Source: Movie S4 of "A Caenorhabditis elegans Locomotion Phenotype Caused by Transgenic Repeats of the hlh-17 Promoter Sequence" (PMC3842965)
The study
The authors make and compare C. elegans lines carrying transgenic arrays that contain the hlh-17 promoter, which is used to drive fluorescent reporters in the four CEPsh glial cells of the head. They test how the worms crawl forward and backward, and measure promoter copy number.

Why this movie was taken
It is an example clip from the blind scoring of touch-induced backward crawling (1-10 scale, 1 being completely normal). It shows one adult of strain VPR156, homozygous for the integrated array vprIs156 [Phlh-17::monomericDsRed]. Movie S3 is the companion clip of a heterozygous worm. Imaging is transmitted light through a macro zoom microscope, on a growth plate at 20°C; no fluorescence is shown. The thin dark rod is the tool, an eyebrow hair attached to a toothpick; in the assay, touch to the anterior quarter of the body is used to induce backward crawling. The clip opens with a text card. Single panel. Scale bar 500 µm according to the caption; frame interval and duration are not stated.

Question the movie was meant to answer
How does a worm homozygous for this array move and hold its body when touched with the hair?

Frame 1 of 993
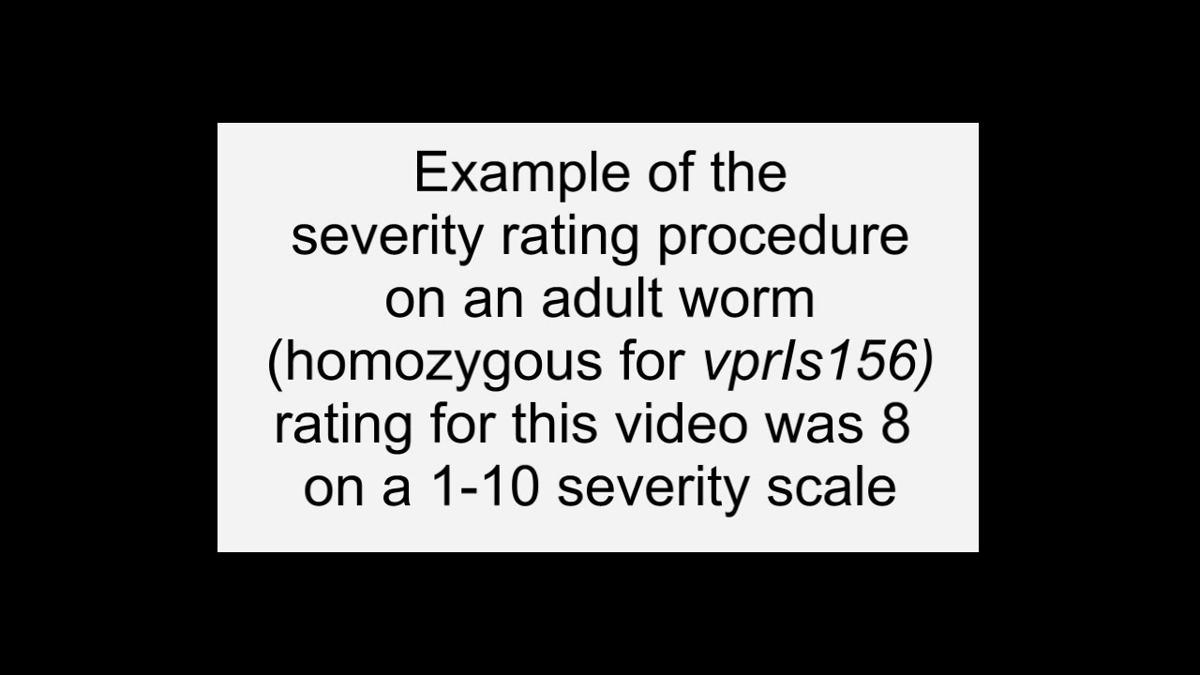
An adult C. elegans crawls by bending dorsoventrally: motor neurons contract body-wall muscle on one side while GABAergic neurons relax the opposite side, and the bend travels along the body. In wild-type worms, gentle anterior touch opens mechanosensitive channels in the ALM and AVM neurons. These engage the backward command interneurons, chiefly AVD and AVA, which drive A-type motor neurons so that waves run from tail to head and the worm reverses. PLM, PVC, AVB and the B-type motor neurons serve forward crawling.

The four CEPsh glia, where the hlh-17 promoter is used to drive reporters, ensheath the CEP sensory endings and wrap the nerve ring, where much of this circuitry connects. This worm carries the vprIs156 array on both homologues, so it has twice the array dose of a heterozygote. The hair will test whether it senses touch, chooses reversal and can carry it out. A defect could come from extra promoter copies sequestering transcription factors, from DsRed, or from damage at the insertion site; one clip cannot separate these.

No animal is visible yet. The card gives the genotype and the scorers' verdict, 8 of 10 for severity. The captions of the companion clips say what is probably being scored: the heterozygote earned a 2 for bending its tail too far ventrally, and another worm of this strain shows ventral coiling while backing. The score therefore points to excess bending toward one side more than to failure to sense touch or to start a reversal.

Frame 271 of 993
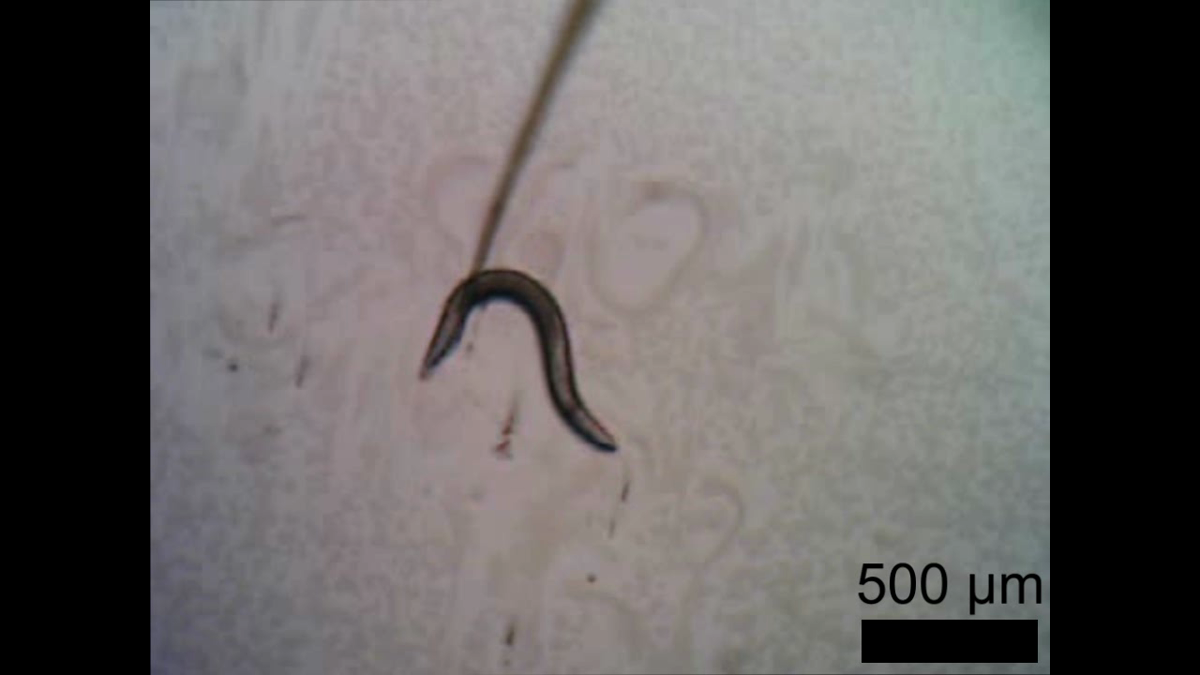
The hair now meets an adult about 1 mm long, on its posterior half, where it could stimulate PLM more readily than ALM or AVM. The contact lies roughly a third of the way along the body from the finer, whip-like end, which is the probable tail. At the opposite end a pale stretch lies beyond a thin dark band, as the pharynx would in front of the granule-filled intestine, so that end is probably the head. Touch here favours forward crawling in wild-type worms, so this is not yet the anterior touch that tests the reversal circuit.

The worm holds one deep bend just headward of the contact and a shallower opposite bend at the neck. Body-wall muscle is therefore probably shortened on the inner side of each curve, so the worm can still bend both ways and is neither limp nor locked on one side. This single posture cannot show whether the wave is travelling backward, forward or has stalled, so the backing defect is not yet visible.

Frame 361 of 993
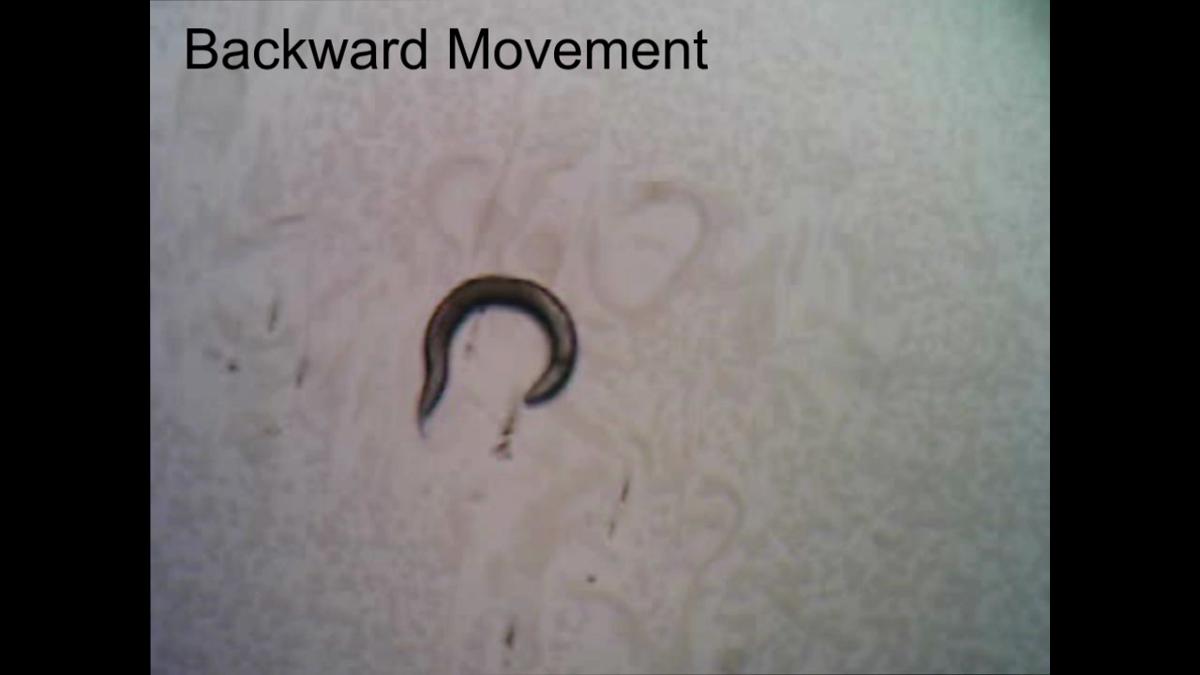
The worm is now reversing, and its body is closing into a hook as it backs. The fine tail leads, sliding out roughly 100-150 µm, while the head is drawn in and curls toward the midbody; the authors' "Backward Movement" label agrees. Slow backing is already under way after the hair leaves the posterior body. The hair then swings round toward the nose, where it stays out of focus and stops about 100 µm short with no visible contact, and backing continues as it withdraws. No clear anterior touch precedes the reversal, so its trigger is uncertain, but the AVA and A-type motor neuron pathway is probably running, since the worm can start to back.

The large mid-body bend has spread headward and replaced the opposite bend at the neck, as a backward-travelling wave would do. Only a weak opposite curve follows it at the tail, so most muscle is now shortened on the same side. The head keeps bending inward after the hair withdraws, so it is not simply being pushed. Probably alternation between the two sides is poorly balanced, although a normal reversal can also end in a deep turn.

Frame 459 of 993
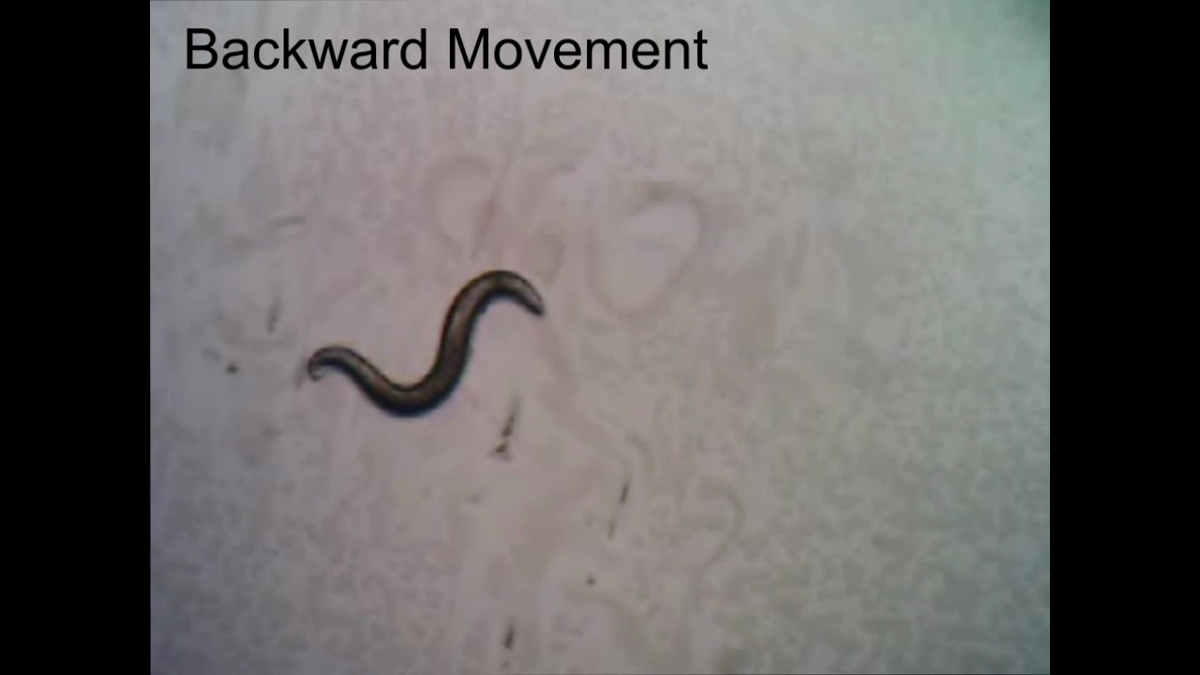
The worm now carries out a sustained, coordinated reversal, backing about a third of a body length with no hair on it. The deep bend stays nearly fixed on the agar while the body slides through it, so along the animal it passes from midbody to just behind the head. Meanwhile, an opposite bend forms near the tail, deepens to about a right angle and moves forward, and a third begins as a tight curl at the tail tip. Waves starting at the tail and travelling headward fit A-type motor neurons driven by AVA, and the lack of obvious slip shows that the muscle is gaining traction.

The head first curls further inward, then straightens as the bend behind it advances, so that hook was transient. This weakens my earlier suggestion of poorly balanced alternation: both sides contract in turn, probably with working cross-inhibition. The machinery for backing is thus present. If the severe score rates ventral coiling, the fault is not yet plain, since the bend toward the original side is so far only a small curl at the tail tip.

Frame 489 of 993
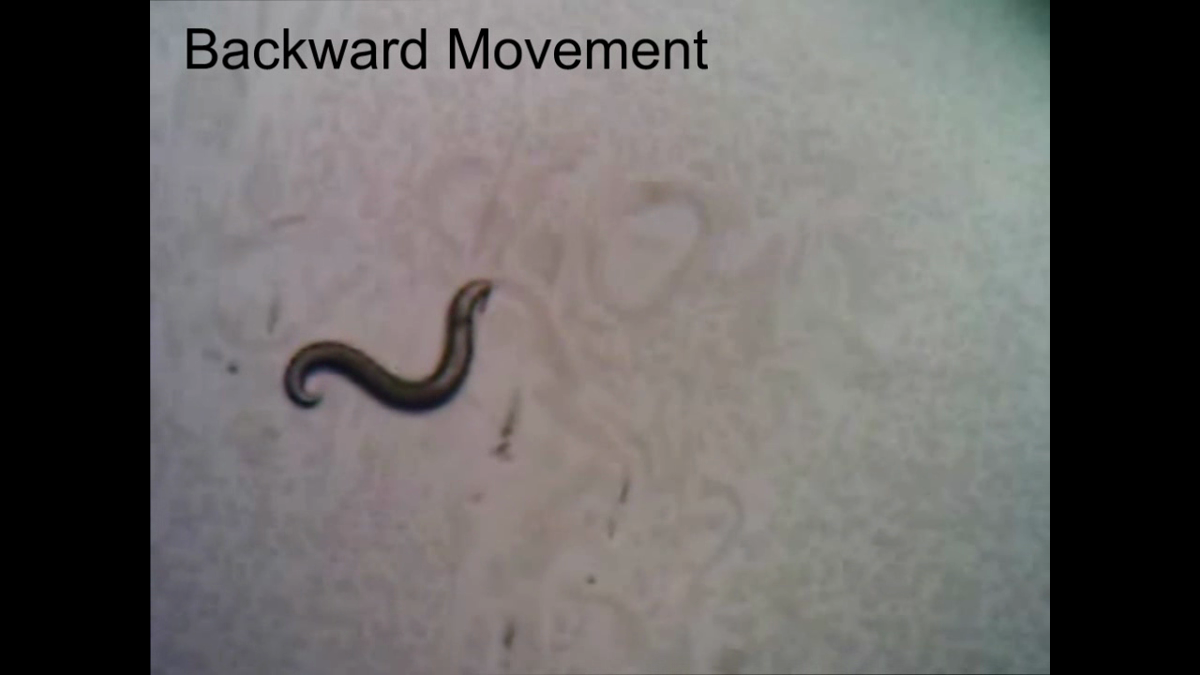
The worm keeps backing along its own track, but its leading tail now winds into a tight curl. In this interval the body slides about a sixth of its length. The middle bend stays almost fixed on the agar, and the bend behind the head runs off the trailing end. The wave is still travelling, so the muscle is still pushing.

At the tail, the small hook has grown steadily into a curl that turns well past a right angle, about twice as sharply as the bend ahead of it. Body-wall muscle on its inner side is probably shortened, driven by the most posterior A-type motor neurons, without timely relaxation by the GABAergic neurons. The curl could still be the start of the next wave. If it fails to open, it would steer the worm into a coil and shorten the reversal, which might explain the severe score.

The trailing end only seems fine-tipped because small dark marks on the agar lie beside the nose; the pale pharyngeal stretch and the dark band behind it still mark it as the head.

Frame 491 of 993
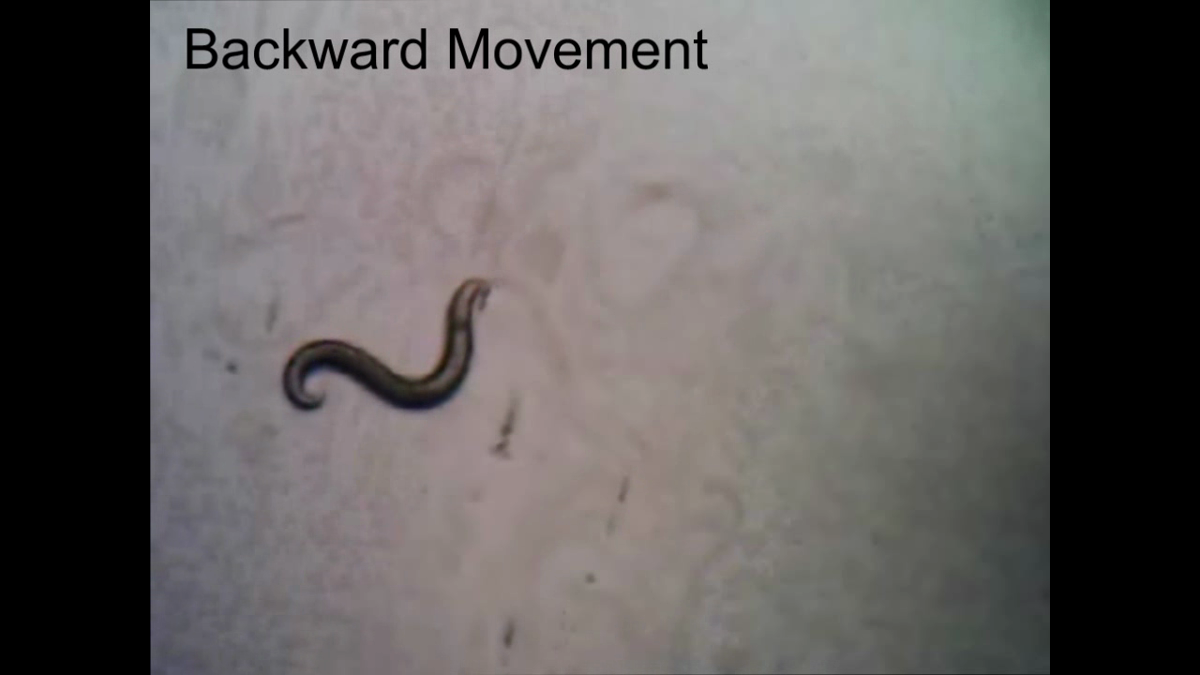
The worm has not measurably moved or changed posture over these two frames. It keeps the tight curl at its leading end, the opposite bend through midbody and the straighter trailing end. Any further closing of the curl is too small to count. This is too short an interval to tell a pause from slow crawling, so it neither supports nor weakens the idea that the curl will fail to open and cut the reversal short.

A broad, soft shadow has spread over the plate on the trailing side of the worm, well away from its body. It is probably the experimenter's out-of-focus hand or tool coming in for another touch. Nothing has contacted the cuticle yet, so the touch receptor neurons have no visible new mechanical input. The present curl therefore precedes any new touch and should not be read as a response to it.

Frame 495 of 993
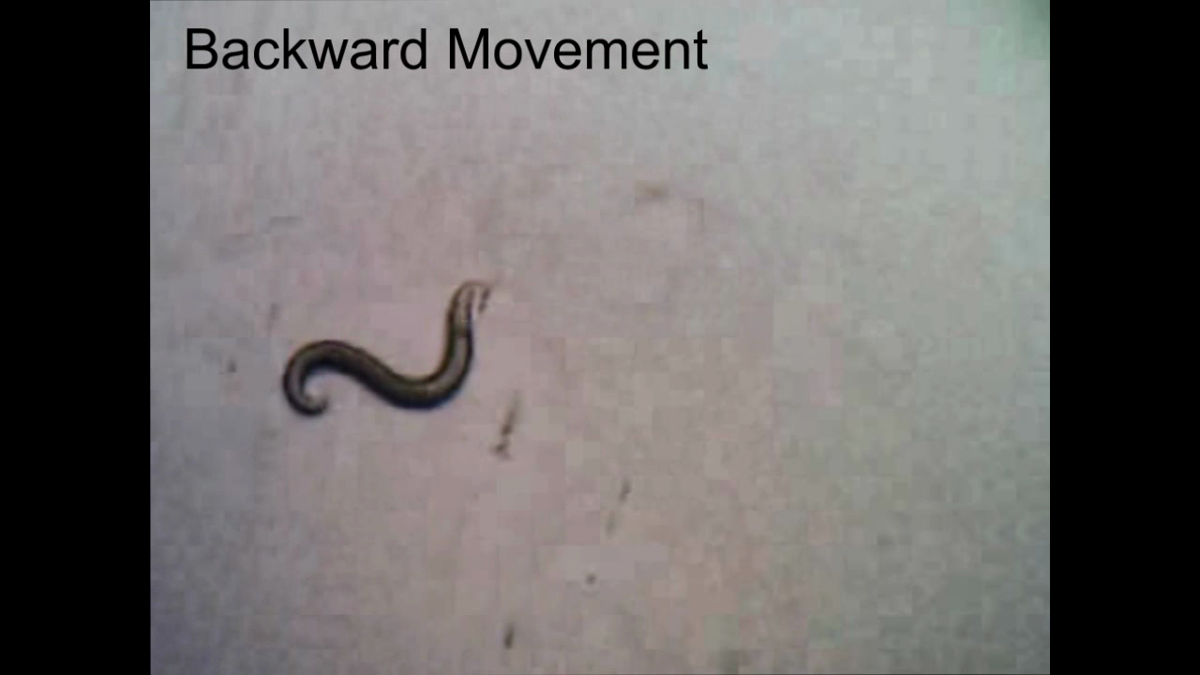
The worm barely changes over these four frames, but what change there is fits slow backing and not a full stop. The curled leading end sits slightly further along its path and the trailing tip is drawn in by a similar amount, roughly 1% of body length, while marks on the agar stay put. That is close to the limit of what can be read. If real, the A-type motor neurons are probably still driving a slow wave, feeding the body into the curl.

The leading curl has not opened, so the muscle on its inner side probably remains shortened. The interval is too short to say whether relaxation there is failing or the next bend is simply still forming.

The shadow beside the worm has lifted without the hair reaching the cuticle, so my suggestion that a new touch was coming is not supported here. The curl and any residual backing continue without visible fresh mechanical input.

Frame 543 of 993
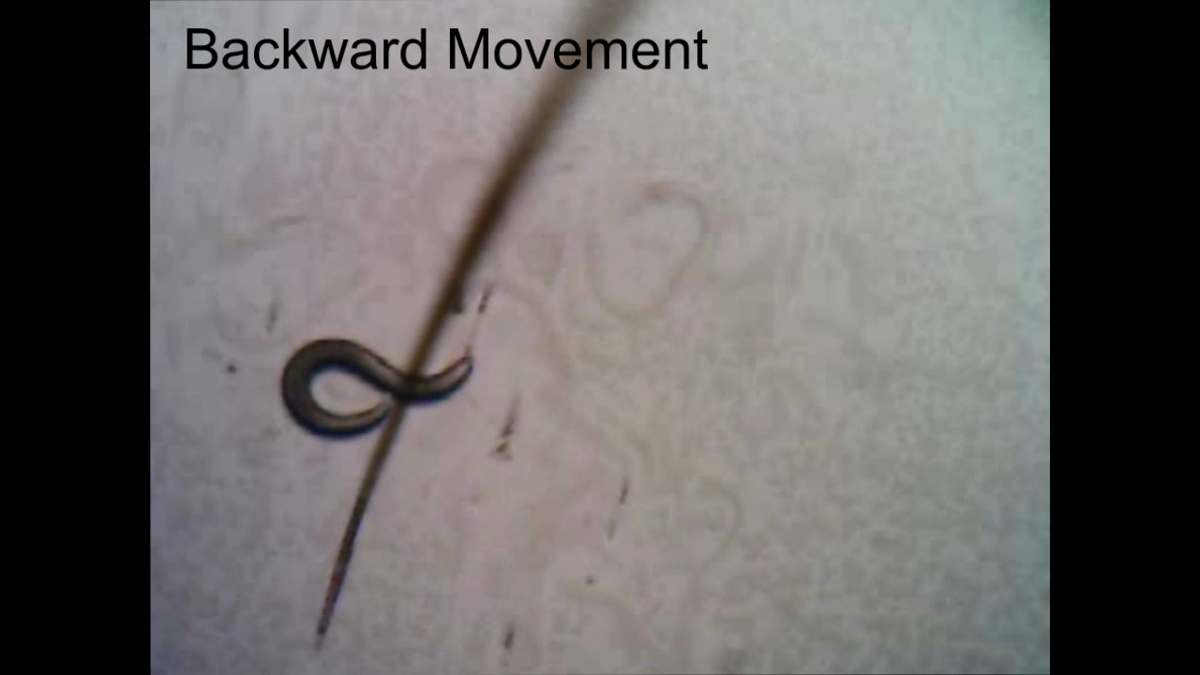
The worm keeps backing without touch, sliding about a fifth of its length along its own track, but it is now steering itself into a loop. The tight tail curl widens as more body feeds through it, while its outer edge stays nearly fixed on the agar. The bend is therefore still travelling headward, probably under A-type motor neuron drive, and muscle there is not locked, as I had feared.

What is missing is a clear opposite bend behind it at the tail, like the deep one that formed there earlier in this reversal. One same-sided curve now occupies about half the body, bringing the tail tip almost against the worm's own side. Probably the next alternation is late or weak, so backing becomes coiling.

The hair now lies over roughly the anterior quarter, though pressure is not evident. The loop formed before it arrived, so this touch did not cause it.

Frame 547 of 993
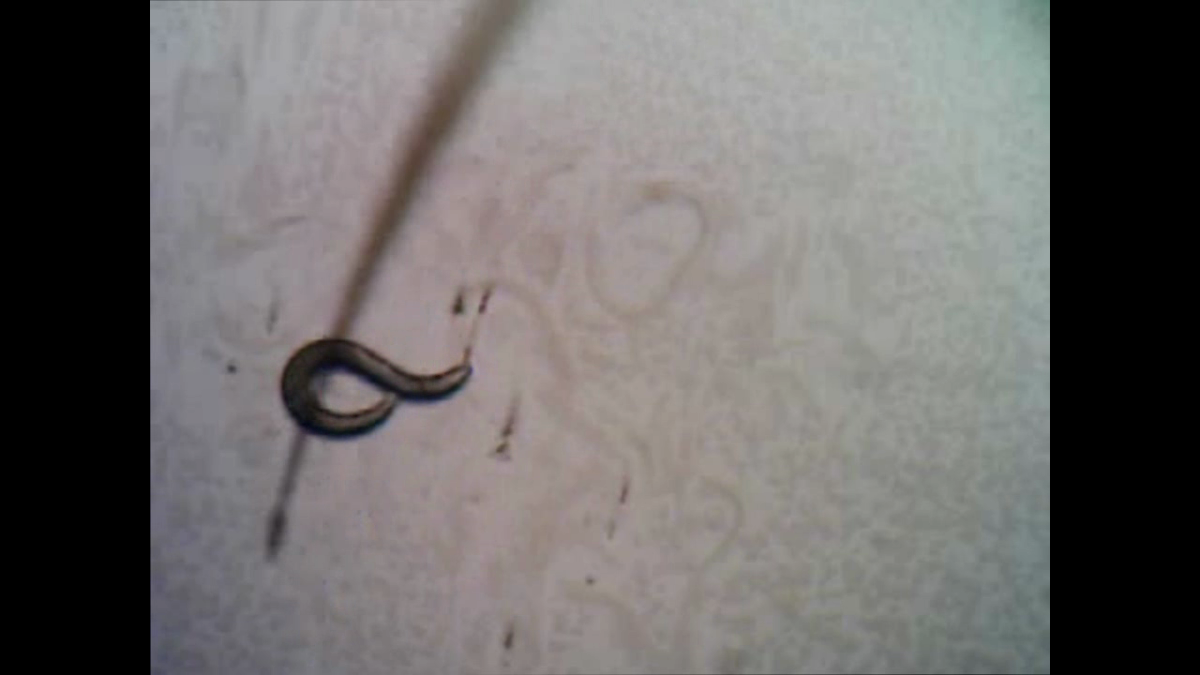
The worm holds its loop almost unchanged as the hair sweeps away from its probable anterior quarter and across the coiled part of the body. The trailing tip stays within about 1% of body length and the outer curve keeps its place on the agar, so any backing is too slow to read here. With the hair gone, the tail tip can be seen resting against, or very close to, the worm's own side.

The worm neither recoils nor speeds up, but this does not show that ALM and AVM failed. The uncovered neck is neither dented nor shifted, and the hair now looks blurred, as if lifted, so it may have pressed little. The worm was also already in reverse, and a few frames may be too short for a new command to reshape the body.

The persistent one-sided curve still fits late or weak opposite bending at the tail. The tail meeting the body could now also physically obstruct backing, though that is a guess.

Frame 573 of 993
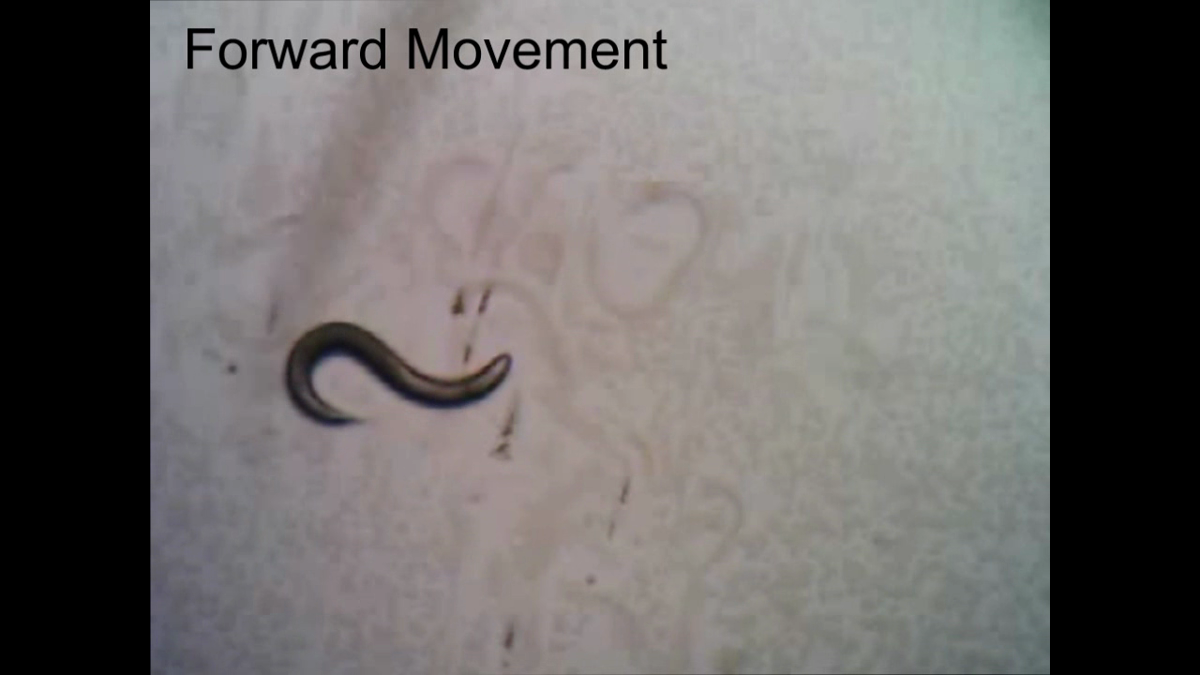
The worm switches from reversing to crawling forward, probably because the hair presses its looped middle-to-posterior body. The hair comes into sharp focus across the loop and drags it headward by about 5% of body length, after which it springs only partly back. The first step forward of the head is therefore passive, but it keeps advancing as the hair lifts, so active crawling has begun. That timing fits PLM exciting PVC and AVB, which would hand control from A-type to B-type motor neurons. A spontaneous end to the reversal remains possible.

The head advances about a tenth of a body length in all, gaining speed as the hair lifts away, while bending afresh at its tip. The fine tail pulls off the worm's side and retraces the curve, so the loop opens. The authors' "Forward Movement" label agrees with this direction.

The worm thus leaves the coil readily. Its posterior muscle is not locked, and the one-sided curling probably depends on the backward programme, though forward crawling has only begun.

